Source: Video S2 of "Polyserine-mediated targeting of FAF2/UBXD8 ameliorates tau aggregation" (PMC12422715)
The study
The authors test whether a stretch of serines (polyserine) can be used as a tag to bring other proteins to tau, and how tagged proteins affect tau in cultured cells, flies and mice.

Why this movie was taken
It belongs to a live-imaging set comparing cells expressing Halo alone, polyserine-Halo, FAF2-Halo or polyserine-tagged FAF2-Halo. By caption and file order this is the polyserine-Halo condition (42 serines, no other protein attached). The cells are HEK293T tau biosensor cells, which carry a P301S tau repeat-domain fragment fused to CFP and YFP. Green should be tau-YFP, blue Hoechst (DNA) and magenta the Halo protein labelled with JF646. Cy3-labelled fibrillar tau seeds were added by transfection just before imaging; their display colour is not stated (possibly white). Halo plasmid was transfected 24 h earlier, so not every cell need express it. Single panel, spinning disk confocal, one frame per 10 min for 18 h; clock in h:min. Scale bar 5 µm.

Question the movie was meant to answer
In cells given labelled tau seeds, what happens over time to the seeds, the cell's own tau and the polyserine protein, and where is each relative to the others?

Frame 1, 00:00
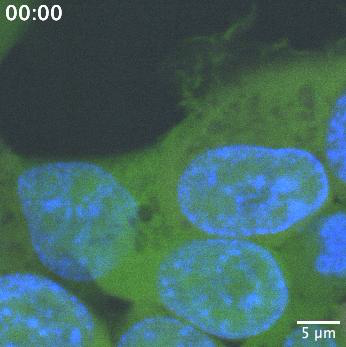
These HEK293T biosensor cells make a soluble P301S tau repeat-domain fragment that stays dispersed until a fibrillar seed enters the cytosol and offers ends onto which it can add, converting it to the same misfolded form. Lipid-transfected seeds probably arrive in endosomes, so they must escape before they can template; in 293T cells, escape from damaged endomembranes limits seeding [PMC5818177]. In earlier work, proteins with long serine runs, such as SRRM2 and PNN, gathered in tau aggregates, and cytoplasmic polyserine assemblies were favoured sites of aggregate growth [PMC9934293]. This experiment asks whether 42 serines on Halo, with no other cargo, meet the seeds and the cell's own tau, and in what order.

At this point tau is unconverted: tau-YFP fills the cytoplasm smoothly and also occupies the nucleoplasm, with no bright foci. Rounded organelles, probably vesicles or vacuoles, exclude it. The cells look healthy, with smooth interphase nuclei, patchy chromatin and thin membrane protrusions at a free edge. One compact, lobed, evenly Hoechst-dense nucleus beside them may be entering mitosis or just leaving it. Neither a seed nor Halo protein is distinguishable here; seeds may not yet have reached these cells or this optical plane, and polyserine-Halo may be absent, or too dilute to see.

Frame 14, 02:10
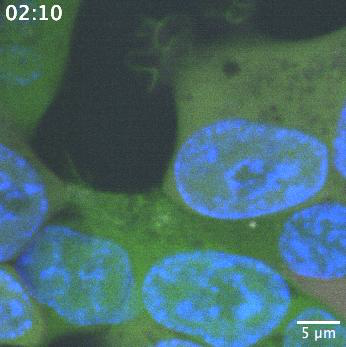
A first candidate tau seed has reached these cells, but it has not yet visibly converted their tau. A compact punctum appears at 01:30 in the narrow cytoplasm beside the large nucleus, is barely detectable at 01:50 and is clear again nearby at 02:10, so it is probably a mobile particle crossing the optical plane. Tau-YFP stays smooth around it, as expected if the seed is still enclosed in an endosome, or if growth on its ends is too slight to resolve. Fine, faint tau-YFP texture near the free edge is probably membrane ruffling, not aggregation.

The upper cell's cytoplasm has a greyer mix of signals than its neighbour, and another patch is tinged with the Halo signal, which suggests diffuse polyserine-Halo at unequal levels, with no assemblies visible.

The cell with the compact nucleus was probably leaving mitosis: over the first hour that nucleus enlarges, rounds and regains patchy chromatin, as in early G1.

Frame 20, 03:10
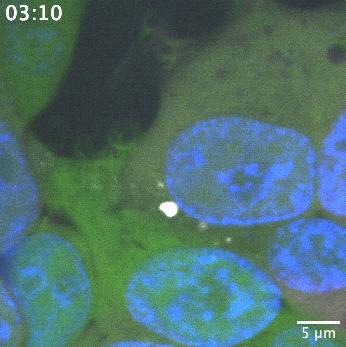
Tau seeds are now collecting in these cells, while their own tau stays mostly soluble. A smooth, very bright body about 2 µm across is absent at 02:20 and at full size by 02:30, then stays beside the large nucleus, shifting slightly and losing some of its roundness. An appearance this abrupt, with no smaller precursor at that spot and no drop in the surrounding tau-YFP, suggests a ready-made clump of seed and transfection lipid moving into the plane, perhaps in a large endosome, rather than templated growth. It lies near the border with the greener neighbour, so which cell holds it is uncertain. Its saturated white signal also hides whether tau-YFP or polyserine-Halo has joined it.

Several smaller puncta now move nearby without clearly growing, as trafficked seed-containing vesicles might. Diffuse Halo-like signal shows no obvious gathering around them. Meanwhile the tau-YFP-rich cell spreads its ruffled margin into the cell-free gap, so seed uptake has not visibly harmed it.

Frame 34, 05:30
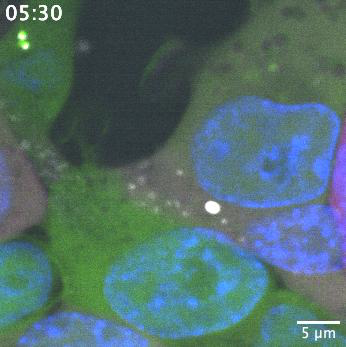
Tau conversion has probably begun in the tau-YFP-rich cell across the gap. Two bright foci enter view around 04:00, at first largely white; by 05:10–05:30 they have tau-YFP-rich rims around pale cores. That fits soluble tau adding onto seeds that reached the cytosol, although the foci arrived already bright, so their initiation was not seen. The surrounding tau-YFP is still plentiful. A faint tau-YFP focus in the upper cell is only a candidate.

Seed load alone does not explain this. The large clump keeps its size without a visible tau-YFP rim, and the many new small puncta stay pale, perhaps because most remain in endosomes. These now lie in a greyer-pink strip that seems continuous with the mottled-nucleus cell, making that cell a likelier owner of the clump than the greener neighbour.

Polyserine-Halo is clearer in a strongly magenta-tinged nucleus at the edge, apparently diffuse, but shows no detectable enrichment at the converting foci.

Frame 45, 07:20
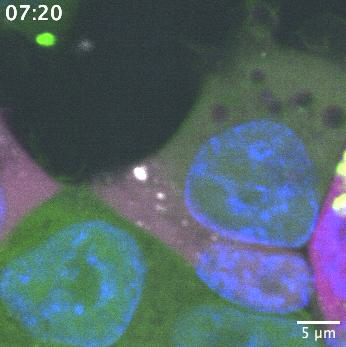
Tau conversion now differs from cell to cell, and the cell with the strongest polyserine-Halo signal contains large tau bodies. They enter view beside its nucleus at 07:00 and are plain by 07:20, already micrometre-sized, so their growth was missed. Their signal mixes tau-YFP with Halo, unlike the nearly pure tau-YFP of the focus across the gap, but dense tau lying in Halo-filled cytoplasm would look like this even if polyserine did not bind it. Recruitment therefore cannot be read from the mixed signal; Halo remains abundant in the surrounding cytoplasm and nucleus.

Across the gap, a separate tau-YFP focus is faint at 05:50, ring-like by 06:10, and a solid body about 2 µm across lies there by 07:20 as its cell withdraws. Continued recruitment of soluble tau fits, although focus may contribute.

Polyserine-Halo probably keeps accumulating in the seed-rich cell, yet its seed clump keeps its size and gains no tau-YFP rim. Its back-and-forth travel over several micrometres suggests transport in an endosome. The upper cell's candidate focus has not grown.

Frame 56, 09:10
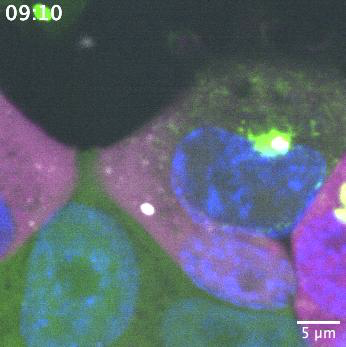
The upper cell now undergoes tau conversion in full view. A seed-like body about 2 µm wide enters the plane in the cytoplasm beside its nucleus at 07:30 and overlies the nucleus by 07:40. Tau-YFP builds on one side from 08:00; the deposit covers about 8 µm² at 08:40 and twice that, as an irregular mass, by 09:10. This asymmetric growth fits templating from exposed seed ends, probably after partial escape from an endosome.

Diffuse tau-YFP begins a steady decline from about 08:40, while a non-aggregating neighbour stays constant, so bleaching or a general dimming is unlikely. The nucleoplasm has lost roughly a quarter of its signal by 09:10, probably because its tau exits through nuclear pores as the cytosolic pool is consumed. Tau speckles spread through the cytoplasm and begin to line the nuclear edge; in other seeded biosensor cells, such a perinuclear ring follows the cytoplasmic aggregate [PMC12934672]. The nucleus becomes indented around the mass, which therefore probably lies in a cytoplasmic pocket rather than inside the nucleus.

Polyserine-Halo shows no obvious enrichment in the new tau growth, though the saturated core could hide some. Both Halo-expressing neighbours gain diffuse Halo, yet the mobile seed clump still lacks a tau-YFP outgrowth, consistent with continued enclosure.

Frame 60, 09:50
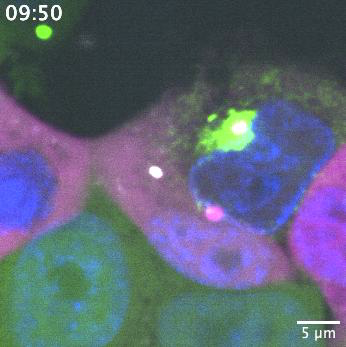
The upper cell is still feeding soluble tau into its seeded aggregate. The tau-YFP mass extends away from its seed core along the indented nucleus and nearly doubles in area in 40 minutes, to about 31 µm² and 9 µm long by 09:50, while detached pieces lie nearby. The nucleoplasm has now lost about half of its original tau-YFP and the cytoplasmic haze thins, so the soluble pool is shrinking but not yet spent. Tau speckles line up along the nuclear edge as a partial perinuclear ring.

Polyserine-Halo now probably appears in concentrated form for the first time. A smooth, round, Halo-rich body about 2 µm wide is absent at 09:10 and full-sized at 09:20, wedged between the upper cell's nucleus and its Halo-rich neighbour's. It may have drifted into plane rather than assembled here, and its owner is uncertain. It slides along the nuclear border and by 09:50 touches a small tau-YFP patch in that perinuclear line, without clear tau-YFP in its interior. Contact is therefore suggestive, not evidence of recruitment. In earlier live imaging, most tau aggregates in cells with 42-serine-Halo assemblies began within 2 µm of one [PMC9934293].

The mobile seed clump makes another round trip, still without tau-YFP outgrowth.

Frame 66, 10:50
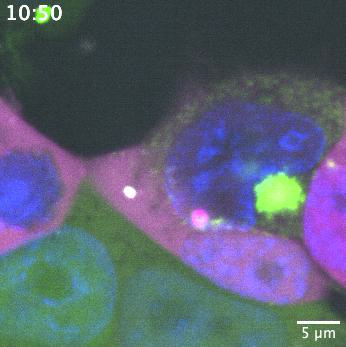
The upper cell's tau aggregate now moves and compacts, with only slight further growth. Between 09:50 and 10:50 it travels about halfway round the nucleus, and the nuclear indentation travels with it, so nucleus and aggregate may be rotating together. Dynein pulling on microtubules could drive this, but neither is labelled. The ragged 9 µm mass becomes a rounder body about 6 by 7 µm, with its loose pieces mostly gone, perhaps gathered in, yet its area stays at 31–34 µm². The seed core fades to a faint centre, probably buried, tilted out of plane or masked by tau-YFP. Nucleoplasmic tau-YFP falls to less than a third of its starting level, so the soluble pool is approaching exhaustion. A faint tau-YFP spot within the nuclear outline from 10:10 could be intranuclear or out-of-focus tau.

The polyserine-Halo body now carries a thin tau-YFP fringe. The upper cell's aggregate touches or nearly touches it around 10:10–10:20, then moves on; streaks of tau bridge them briefly and parts of the body's interior brighten, but the body persists with a small tau patch beside it. It lies along the edge of the neighbour's Halo-rich cytoplasm, so the two may be in different cells, and their failure to fuse says little about affinity.

The mobile seed clump still shows no tau-YFP outgrowth.

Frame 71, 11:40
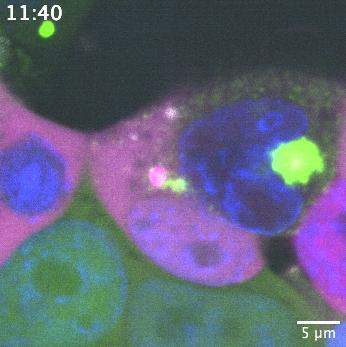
The polyserine-Halo body and the small tau-YFP patch beside it now behave as a linked pair. They stay together for over an hour, and between 11:30 and 11:40 they move off the upper cell's nuclear border into the neighbour's Halo-rich cytoplasm as both nuclei shift. The tau patch enlarges to nearly 2 µm and becomes richer in tau-YFP, with a narrow bridge to the Halo body and a faint fringe around it. This strengthens the case for attachment and fits tau growing at the Halo body's surface, although refocusing or a shared organelle could contribute. The Halo body itself now appears about 2.6 µm wide, so it may be gaining polyserine as Halo accumulates. The two signals remain mostly side by side rather than mixed.

The upper cell's large aggregate has probably exhausted its supply: nucleoplasmic tau-YFP stops falling after about 11:00, and the aggregate changes little in size while its nucleus stays folded around it. A pale centre shows again at 11:40, consistent with a buried seed core.

The mobile seed clump reaches the nuclear border by 11:20 without tau-YFP outgrowth. Only a dimmer spot remains near there at 11:40, so it has probably left the plane rather than dissolved.

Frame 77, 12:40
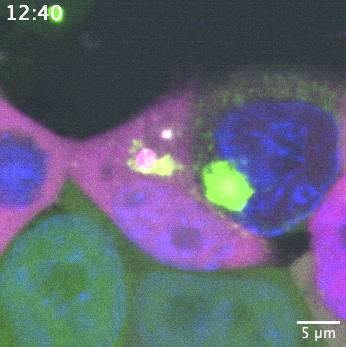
Tau is now growing around the polyserine-Halo body in the Halo-rich cell. The attached tau patch enlarges slowly until 12:20, then faster: by 12:40 it is a lobe over 3 µm long, with smaller tau-YFP pieces on the body's opposite side. The Halo body remains round and distinct at nearly 3 µm, so tau probably templates on its surface rather than filling it. A seed hidden inside or beside it could also be driving growth; elsewhere, assemblies of polyserine-containing proteins gather tau seeds [PMC12926022]. A bright seed punctum a few micrometres away, probably the mobile clump, still gains no tau-YFP.

The upper cell's aggregate circles more than halfway round the nucleus without clear growth. The indentation and a ring-shaped chromatin landmark keep pace with it, each moving the same way round, which strengthens the case for nuclear rotation. No further tau joins it visibly, as expected once the soluble pool is spent.

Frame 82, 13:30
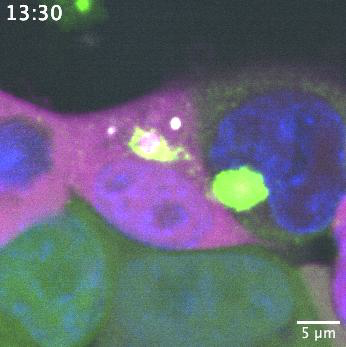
Tau in the Halo-rich cell is now enclosing the polyserine-Halo body instead of only extending from its side. The separate tau-YFP pieces thicken and join over 50 minutes. By 13:30 they form a nearly continuous, ragged cup about 6 µm long, covering roughly 20 µm², with small fragments trailing toward the upper cell. This fits continued templating along the body's surface as soluble tau is recruited. The Halo-rich core persists as a compact disc about 3 µm wide, although tau-YFP now shows patchily across it. Overlying tau, tau growing inwards or a hidden seed could each explain that; the Halo signal itself does not spread into the surrounding cup, where it matches the cytoplasm, so there is no sign that the body is dissolving into the tau.

The bright seed punctum wanders to the cell margin and back, and a second appears by 13:20. Neither gains visible tau-YFP, so seed presence alone still does not predict growth here.

The upper cell's aggregate stays near 40 µm² in its nuclear notch, consistent with a depleted supply. Aggregate and nucleus now turn only slightly, so rotation has slowed.

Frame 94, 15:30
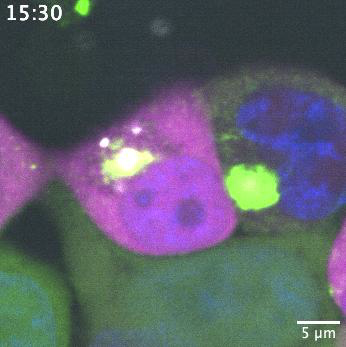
Tau finishes covering the polyserine-Halo body in the Halo-rich cell. The body's outline is still distinct at 13:50, its rim gains tau-YFP by 14:10, and tau-YFP covers nearly the whole disc by 14:30–14:50. The Halo-rich core does not disperse: it remains a compact disc about 3 µm wide inside the larger tau mass, so tau has grown over or into it while polyserine stays concentrated at the centre. Seed dye or saturation could still hide some of the detail. The mobile seed puncta come close at 14:10 but remain outside, so their fusion does not readily explain the change.

The tau shell around the core carries little or no more Halo than the nearby cytoplasm. Its mixed signal is what tau lying in Halo-filled cytoplasm should give, and a tau aggregate in the Halo-alone companion movie has the same appearance. The contrast with the nearly pure tau-YFP of the Halo-poor upper cell therefore reflects the amount of Halo in each cell, not demonstrated recruitment.

The beaded tau strand toward the upper cell shortens and is largely gone by 14:50, probably drawn in or out of plane. The upper cell's aggregate holds at about 40 µm² with a more scalloped edge, while small rod-like tau pieces persist beside its folded nucleus.

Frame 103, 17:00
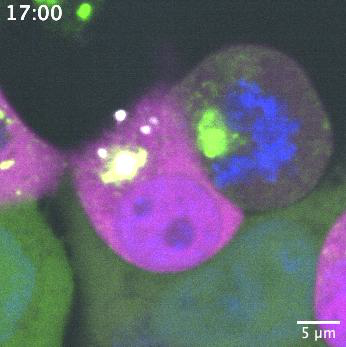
The upper cell enters mitosis despite carrying its large tau aggregate. Its chromatin gathers into coarse threads from about 16:20 and separate clumps by 16:40 as the cell rounds up. By 16:50–17:00 the smooth nuclear outline is gone and irregular chromosomes gather centrally, so the nuclear envelope has probably broken down and the cell is in prometaphase. Some chromosomes curve around the aggregate, which may impede their alignment.

The aggregate holds at about 43 µm² until 16:10, falls to 12 µm² in this plane at 16:30, recovers to 29 µm² at 16:40 and is ragged, about 4 by 7 µm, at 17:00, with small pieces facing the chromosomes. Such rapid swings fit a body shifting and tilting through the plane as the cell rounds; some fragmentation is possible, but diffuse tau-YFP does not clearly rise, arguing against dissolution.

The Halo-rich interphase cell keeps its aggregate around the compact polyserine core, with seed puncta still separate. A second Halo-rich cell has shown fine tau-YFP puncta since about 15:30 and now holds tau bodies around a micrometre wide. Their Halo content is no higher than its cytoplasm's, so they show tau conversion without evident polyserine enrichment.

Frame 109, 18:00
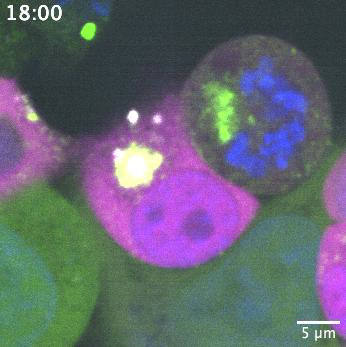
The upper cell remains in mitosis for another hour without forming a metaphase plate or separating its chromosomes. They spread from a central cluster into a horseshoe that opens toward the tau aggregate, with a small tau piece inside at 18:00. The aggregate may block alignment, but an end-on view of a prometaphase ring, or Hoechst and light stress, could also explain this. The aggregate almost vanishes from the plane by 17:40, then returns as a bar about 8 µm long and 2 µm wide, without a lasting rise in diffuse tau-YFP. It therefore probably tilted out of plane or was reshaped as the cell rounded, rather than dissolving.

In the Halo-rich cell, tau keeps accumulating around the polyserine core: the aggregate fills in and becomes rounder, growing from about 23 to 33 µm² in the hour, while the core stays compact at just over 3 µm. One seed punctum now abuts its edge, while others stay apart. Tau around the core still holds little more Halo than the cytoplasm, so what the cell shows is a polyserine body embedded in tau, not polyserine spread through the aggregate. Most polyserine-Halo remains diffuse.

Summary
These cells keep P301S tau-YFP soluble until fibrillar seeds offer ends onto which it can add. At 00:00 tau is diffuse in cytoplasm and nucleus. Seed-like puncta arrive from about 01:30, and a large clump at 02:30, but many gain no visible tau-YFP, probably because they stay in endosomes. Tau-YFP-rimmed foci are visible by 05:10–05:30 in a cell across the gap. In the Halo-poor upper cell, tau grows from one side of a seed-like body from 08:00, and the diffuse pool drains steadily from 08:40 to about 11:00 as tau speckles line the nuclear edge. That aggregate reaches about 31 µm² by 09:50, compacts to about 6 by 7 µm by 10:50, then changes little as its supply runs out.

In the neighbouring Halo-rich cell, a polyserine-Halo body appears at 09:20. A tau patch stays attached to it, expands from 12:20, encloses it by 13:30 and covers it by 14:30–14:50. The body persists as a compact core about 3 µm wide while tau around it is still increasing at 18:00. The upper cell enters mitosis at about 16:20–17:00 and has not divided by 18:00.

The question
Partly answered. Some probable seeds precede or accompany tau growth, whereas others stay separate and bare to 18:00. Tau goes from diffuse (00:00) to compact aggregates (05:30, 10:50), with loss of the soluble pool in the upper cell. Polyserine-Halo is mostly diffuse, but one concentrated body sits beside a tau patch (10:50), is cupped by tau (13:30) and remains as the aggregate's core (18:00). In this cell the Halo body was therefore seen before most of the tau growth, rather than joining a finished aggregate; this fits earlier live imaging in which most tau aggregates began within 2 µm of 42-serine-Halo assemblies [PMC9934293]. Tau outside the core shows no clear polyserine enrichment: its Halo signal is close to the cytoplasm's, and a tau aggregate in the Halo-alone movie looks the same. Halo alone also did not prevent such an aggregate from forming, without an obvious Halo body. A hidden seed, overlap in depth, Cy3 signal and saturation limit the reading, and one clear case cannot show that polyserine caused the growth.

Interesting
1. The upper cell's nucleus slowly loses most of its diffuse tau while tau aggregates outside it (08:40–11:00), and a non-aggregating neighbour does not dim. Nuclear tau probably drains through pores into the growing aggregate; fairly sure of the loss, less of the route. Photoactivating nuclear tau, or tethering it there, would test this.

2. The aggregate, its nuclear indentation and chromatin landmarks turn together by about one and a quarter turns (09:50–12:40), so the aggregate may be mechanically coupled to a rotating nucleus. Co-movement is fairly sure; the cause is a guess. Volume imaging with labelled microtubules and lamin, plus dynein inhibition or LINC disruption, would test it.

3. The aggregate-bearing cell enters mitosis but forms no visible metaphase plate by 18:00, with chromosomes in a horseshoe opening toward tau. The aggregate might obstruct alignment; low confidence, because this view may be end-on, and Hoechst or light could delay it. A cell in the FAF2-Halo movie also stays about two hours in mitosis with chromosomes scattered round a branched tau aggregate, so polyserine is not needed for this picture. Timing mitosis in many cells with and without aggregates, using labelled tubulin and gentler illumination, would test it and show which daughter inherits tau.

